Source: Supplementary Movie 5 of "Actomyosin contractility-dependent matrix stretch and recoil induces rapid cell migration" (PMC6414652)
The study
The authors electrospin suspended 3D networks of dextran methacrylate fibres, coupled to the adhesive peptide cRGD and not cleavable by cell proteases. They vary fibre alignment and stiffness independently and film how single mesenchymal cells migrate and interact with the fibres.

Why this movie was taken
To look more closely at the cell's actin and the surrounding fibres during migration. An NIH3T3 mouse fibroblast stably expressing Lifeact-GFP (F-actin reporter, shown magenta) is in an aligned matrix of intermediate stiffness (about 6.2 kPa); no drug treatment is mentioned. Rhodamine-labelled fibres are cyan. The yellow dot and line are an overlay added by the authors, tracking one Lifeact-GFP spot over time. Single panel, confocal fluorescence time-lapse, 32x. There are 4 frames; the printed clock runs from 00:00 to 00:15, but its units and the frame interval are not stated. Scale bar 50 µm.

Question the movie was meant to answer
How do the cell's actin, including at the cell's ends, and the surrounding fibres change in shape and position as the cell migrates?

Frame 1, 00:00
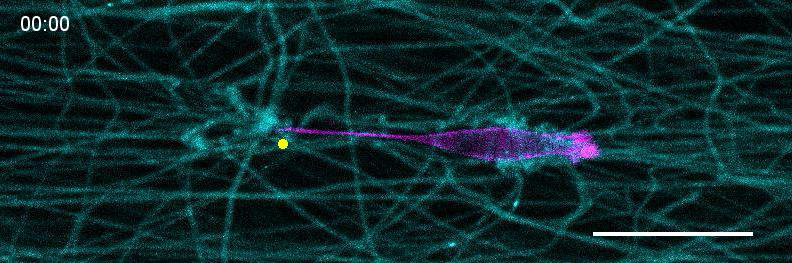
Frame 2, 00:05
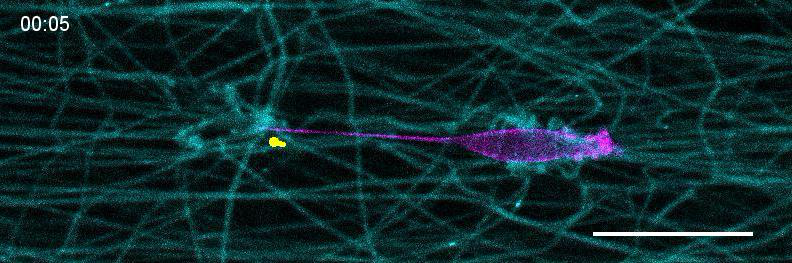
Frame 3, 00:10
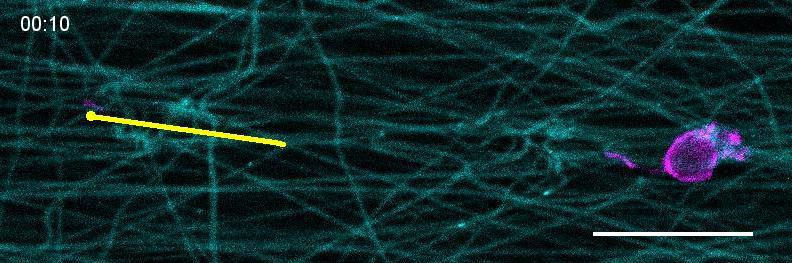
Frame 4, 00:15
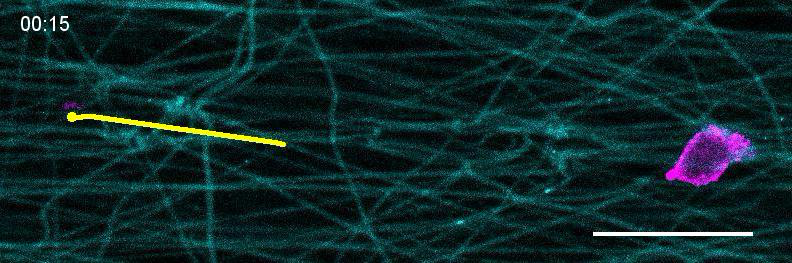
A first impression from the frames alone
The remnant ends up on the far side of the tangle the tail seemed to hold, and keeps moving after the tangle has nearly stopped. Seen: before the break the Lifeact tail ends at the front-facing side of the dense tangle. Afterwards the remnant lies about 30 µm behind the tangle, having moved roughly 55-60 µm while the tangle moved about 25 µm. In the last interval it moves about 6 µm more and lies flatter along the fibres, while the tangle moves about 2 µm. A passive plaque fixed to the tangle could not change order with it. Inference: the load-bearing adhesion was probably on a different, more stretched fibre running through or over the tangle, so the visible bunch was a bystander or secondary anchor. Alternatively, the fragment slid along a fibre or is still contracting. The fibre that carries the cell's load may therefore not be the one that looks most deformed.

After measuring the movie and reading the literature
Broken cell tail recoils past its fibre knot
In the one break filmed here, the scrap left by a snapped fibroblast tail sprang back about twice as far as the brightest part of the fibre knot it seemed to end at and landed behind it, so it was not fixed to that part of the knot; what it was fixed to is unknown.

The test that would settle this, following the fibre under the remnant through the break, cannot be done with these four frames, and my attempt to find that fibre failed its control. What follows is one event in one cell.

A slingshotting fibroblast pulls on soft aligned fibres until its tail breaks, leaving a scrap of actin. The reader saw the scrap end up on the far side of the fibre knot where the tail seemed to end. The pixels support this. Across the break the tail end and its presumed remnant moved back about 54 µm, the knot's bright lobe 25 to 26 µm and its lower lobe 15 to 16 µm. The scrap lay about 29 µm behind the bright lobe, then moved another 6.5 µm while parts of the knot moved 1.6 to 3.1 µm.

Three points weaken the contrast. Before the break the tip was already under the bright lobe. The scrap is only about 7 µm behind the rearmost bunch. And fibres just in front of the scrap were still creeping 4 to 5 µm. The scrap did not shorten, which argues against continued contraction. Drift is excluded. A straight, in-focus hidden tail of 13 to 25 µm would have been detected; a longer or out-of-focus one is not excluded.

So the scrap was not fixed to the bright lobe. What held it is untested. My best guess, at 0.4, is stretched axial fibres running through the knot or reaching an anchor beyond it. A patch behind the knot seemed to show such a strand, recoiling 28 µm beside neighbours at 16 to 18. But away from the cell axis the same matcher produced equally coherent displaced patches, with 103 of 358 matches off in the region above and 5 of 1252 below. I no longer count it. Sliding or release and re-sticking of the scrap is nearly as likely (0.35), helped by fibres to its left moving only 1.6 µm; a different object entering view is possible (0.15).

The overtaking itself repeats in 0 of 5 other movies, most of which cannot test it. Of two other slingshot cells with a rear bunch, one had a tail visibly extending beyond it (Movie 4) and one did not (Movie 2).

The source paper prints these frames (Supplementary Fig. 5a), calls the scrap tethered to the recoiled matrix, and sketches tension along fibres beyond the cell's ends while recruited fibres bunch around it (Fig. 6d). It does not compare scrap with knot. What is left as new is that single measured mismatch.

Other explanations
1. The tail already ran beyond the tangle, faint or out of focus (0.15, counted inside the 0.4). For: Movie 4; the tip is under the lobe by frame 2; the passages read do not say whether this movie is single planes or projections. Against: an in-focus straight extension of 40 or 80 px (13 or 25 µm) with the remnant's fluorescence would have been seen (real 3.5 and 2.5; injected 35 and 18; null 95% 5.1 and 4.1). At 120 px (38 µm) the test is weak (real 2.0, injected 11.5, null 95% 9.9). Out-of-focus tail not excluded.
2. The scrap slid along a fibre, or let go of the tangle, snapped back elastically and re-stuck (0.35). For: it moved 6.5 µm while fibres to its left moved 1.6 µm; the tip had already gone about 6 µm rearward while the lobe moved about 1 µm. Against: a freed scrap needs something to pull it rearward; fibres just in front also crept about 4-5 µm.
3. Different object from the tail tip, for example turned or refocused into view (0.15). Nothing was visible there before; the authors link the two, but a 5 min gap cannot prove it.
4. Residual contraction of the fragment (0.05). Against: both ends moved equally and length did not shrink. Blebbistatin after the break cannot be tested here.
5. Other, including a depth shift of the matrix during recoil (0.05). Lateral stage drift excluded.

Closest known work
PMC6414652 (source, opened) is the nearest: same event and same frames, tail rupture leaving adhesive remnants on recoiling matrix, and a scheme with tension in fibres beyond the cell's ends (Fig 6d). Left as new: only the measured mismatch, about 54 µm for the remnant against 15-26 µm for two tangle lobes, in one event.
Chen 1981 (J Cell Biol 90:187): not opened, known through the source and its rebuttal; tail rupture leaves remnants on rigid glass, so no matrix recoil.
PMC12557527 (opened, keyword passages only, all reference list): traction on single fibres in 3D arrays; no tail-rupture result seen.
PMC9280074 (abstract opening only): model of force spreading in disordered fibre networks; a lead for uneven transmission, not a test.
PMC5635002 (abstract opening only): fibre sliding and merging make collagen remodelling irreversible; a lead for bunches that recoil incompletely.
Searches in checks gave no closer match.

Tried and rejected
The -28 µm fibre patch is withdrawn as evidence: the off-axis control gives equally coherent displaced patches. In that control the axis band itself gave 9 of 92 outliers and no coherent run against its local median, so the patch is not singled out by the control either. Matches of -42 to -59 µm near the tip, which would have suited the hypothesis, were not used for the same reason. The upper-arm recoil of -35 µm and the upper-left junction match of -36 µm are not relied on; finer windows near that junction gave about -16 µm. Unrestricted tangle tracking across the break failed with rightward matches and was replaced by a leftward-restricted search. Apparent -6 µm creep under the remnant could come from the moving overlay mask; masked values there were poor or unusable. In Movie 4, remnant-to-bead comparison failed: the remnant is too faint and bead pairing ambiguous.

